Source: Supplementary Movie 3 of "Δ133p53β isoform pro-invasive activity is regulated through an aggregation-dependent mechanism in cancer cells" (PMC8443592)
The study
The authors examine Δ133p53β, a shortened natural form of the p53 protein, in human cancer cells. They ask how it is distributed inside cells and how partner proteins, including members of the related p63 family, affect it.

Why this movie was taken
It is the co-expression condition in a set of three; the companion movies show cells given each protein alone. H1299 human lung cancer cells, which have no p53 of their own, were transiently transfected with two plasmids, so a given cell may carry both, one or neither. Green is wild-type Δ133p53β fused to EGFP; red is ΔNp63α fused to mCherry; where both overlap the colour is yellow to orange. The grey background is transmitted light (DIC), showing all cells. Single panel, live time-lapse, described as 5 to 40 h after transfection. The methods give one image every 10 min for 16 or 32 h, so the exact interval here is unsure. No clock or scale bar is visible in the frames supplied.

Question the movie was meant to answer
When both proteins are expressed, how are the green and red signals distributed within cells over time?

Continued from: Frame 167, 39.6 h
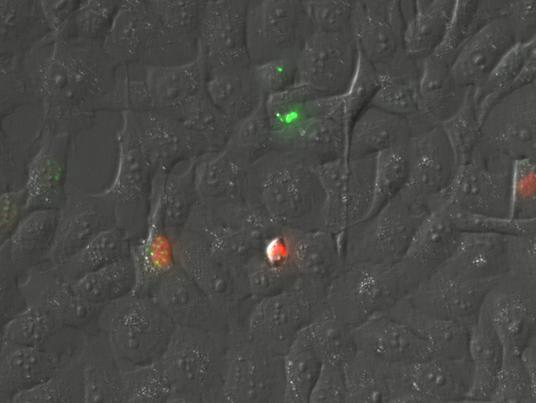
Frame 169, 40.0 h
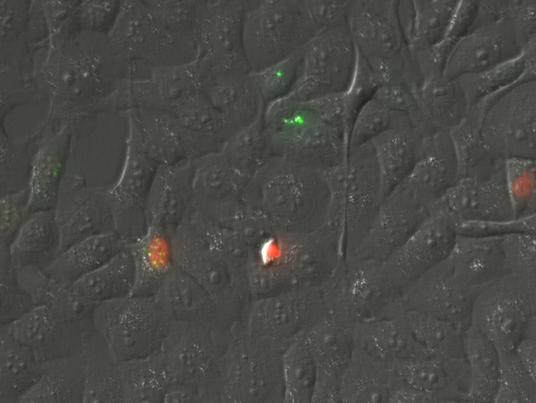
Δ133p53β signal drops sharply as the newly divided cells flatten. EGFP across the pair falls by about 40% between 39.6 and 40.0 h, to roughly half its level before rounding, and the main cluster shrinks from adjoining lobes at 39.6 h to a small lobed mass with a short row of spots, without a matching gain in the surrounding haze. The many-foci cell's EGFP does not change, so a dimmer lamp or a field-wide focus shift is unlikely. The bodies may be releasing protein into a pool too dilute to see in the spreading cell, or slipping out of the focal plane; ordinary degradation would be very fast. The sister keeps its single small body.

In the many-foci cell, ΔNp63α still fills an oval, probably the nucleus, studded with Δ133p53β bodies, with a few beside the granules. Co-expression there thus neither disperses the bodies nor draws most ΔNp63α into them, although plasmid dose is uncontrolled. The strongly ΔNp63α-positive right-edge cell carries only faint, diffuse EGFP without visible bodies, and two weaker left-edge cells carry both signals. The collapsed central cell does not recover.

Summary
Δ133p53β, a truncated p53 core, assembles into bodies as it accumulates, while ΔNp63α stays diffuse in a compact area that is probably the nucleus. Expression was barely detectable at 5 h. One cell without detectable ΔNp63α condensed its Δ133p53β into foci between 6.5 and 8 h; they grew into a few large bodies with a dilute pool from about 15 h that followed the spreading cytoplasm. A second cell, co-expressing from about 8 h, formed a dozen or more small foci by about 11.7 h; its Δ133p53β then levelled off while its ΔNp63α rose about sixfold by 40 h. The central co-expressing cell had strong ΔNp63α with small overlapping spots, then collapsed at 32.5–32.7 h and did not recover, so it probably died. The few-foci cell rounded at 35.0–35.4 h, separated by 38.3 h and re-spread by 39.2 h. Its bodies outlasted division, but its EGFP then fell to about half the pre-mitotic level by 40.0 h. Unlabelled cells crawled and divided throughout, filling the field into a nearly continuous sheet.

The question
The movie answers partly. Where both proteins are expressed, ΔNp63α fills a compact, probably nuclear area and Δ133p53β takes one of three forms: many small bodies mostly in or over that area, with a few beside the granules (many-foci cell, 12–40 h); small faint spots (central cell, to 32.5 h); or faint, diffuse signal without visible bodies (the isolated cell, and a right-edge cell from 34.8 h). The signals therefore overlap in part. In the companion movies, a cell given Δ133p53β alone builds a few very large bodies, and ΔNp63α alone is confined to ovals and forms no bodies. Together this fits smaller or fewer Δ133p53β bodies when ΔNp63α is present. But co-expression does not abolish assembly: bodies in the many-foci cell lasted through a sixfold rise in ΔNp63α. Cells with less conspicuous bodies also held less Δ133p53β, so restraint by ΔNp63α cannot be separated from plasmid dose. Only a few cells were followed, no nuclear marker was used, and colour detail is too coarse to tell whether ΔNp63α enters the bodies.

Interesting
Δ133p53β bodies passed through mitosis and were shared very unequally: one daughter kept a single small body and its sister nearly all the rest. Other cells carrying large protein aggregates also divide and pass them mainly to one daughter [PMC1750924]. The inheritance is clear but comes from one division, and its roughly three-hour mitosis may be incidental. The later fall in EGFP could be release into a dilute pool, loss of protein or a shift out of focus. Tracking many divisions in z-stacks with a chromatin marker, against EGFP alone, would test these.

The few-foci cell's bodies turned as a set: about 130° between 24.4 and 26.9 h, back by about 70° after 30.0 h, then most of a full turn from 31.5 to 34.6 h. Their curved mass never rounded up. They may be gel-like or solid and held in, or around, a rotating nucleus. I am confident of the shared turning, less of the material state, although a bleached body in the companion photobleaching movie regained less than a fifth of its lost signal. A nuclear-envelope marker would locate them.

Δ133p53β stopped accumulating early in the co-expressing cells (near the start in the isolated cell, by about 8 h in the central cell, by about 14 h in the many-foci cell), while it kept rising to about 34 h in the cell without ΔNp63α. ΔNp63α might limit Δ133p53β production or stability, which would by itself keep bodies small. This is a weak inference from few cells; dose-controlled induction of each protein, with total EGFP and body counts, would test it.

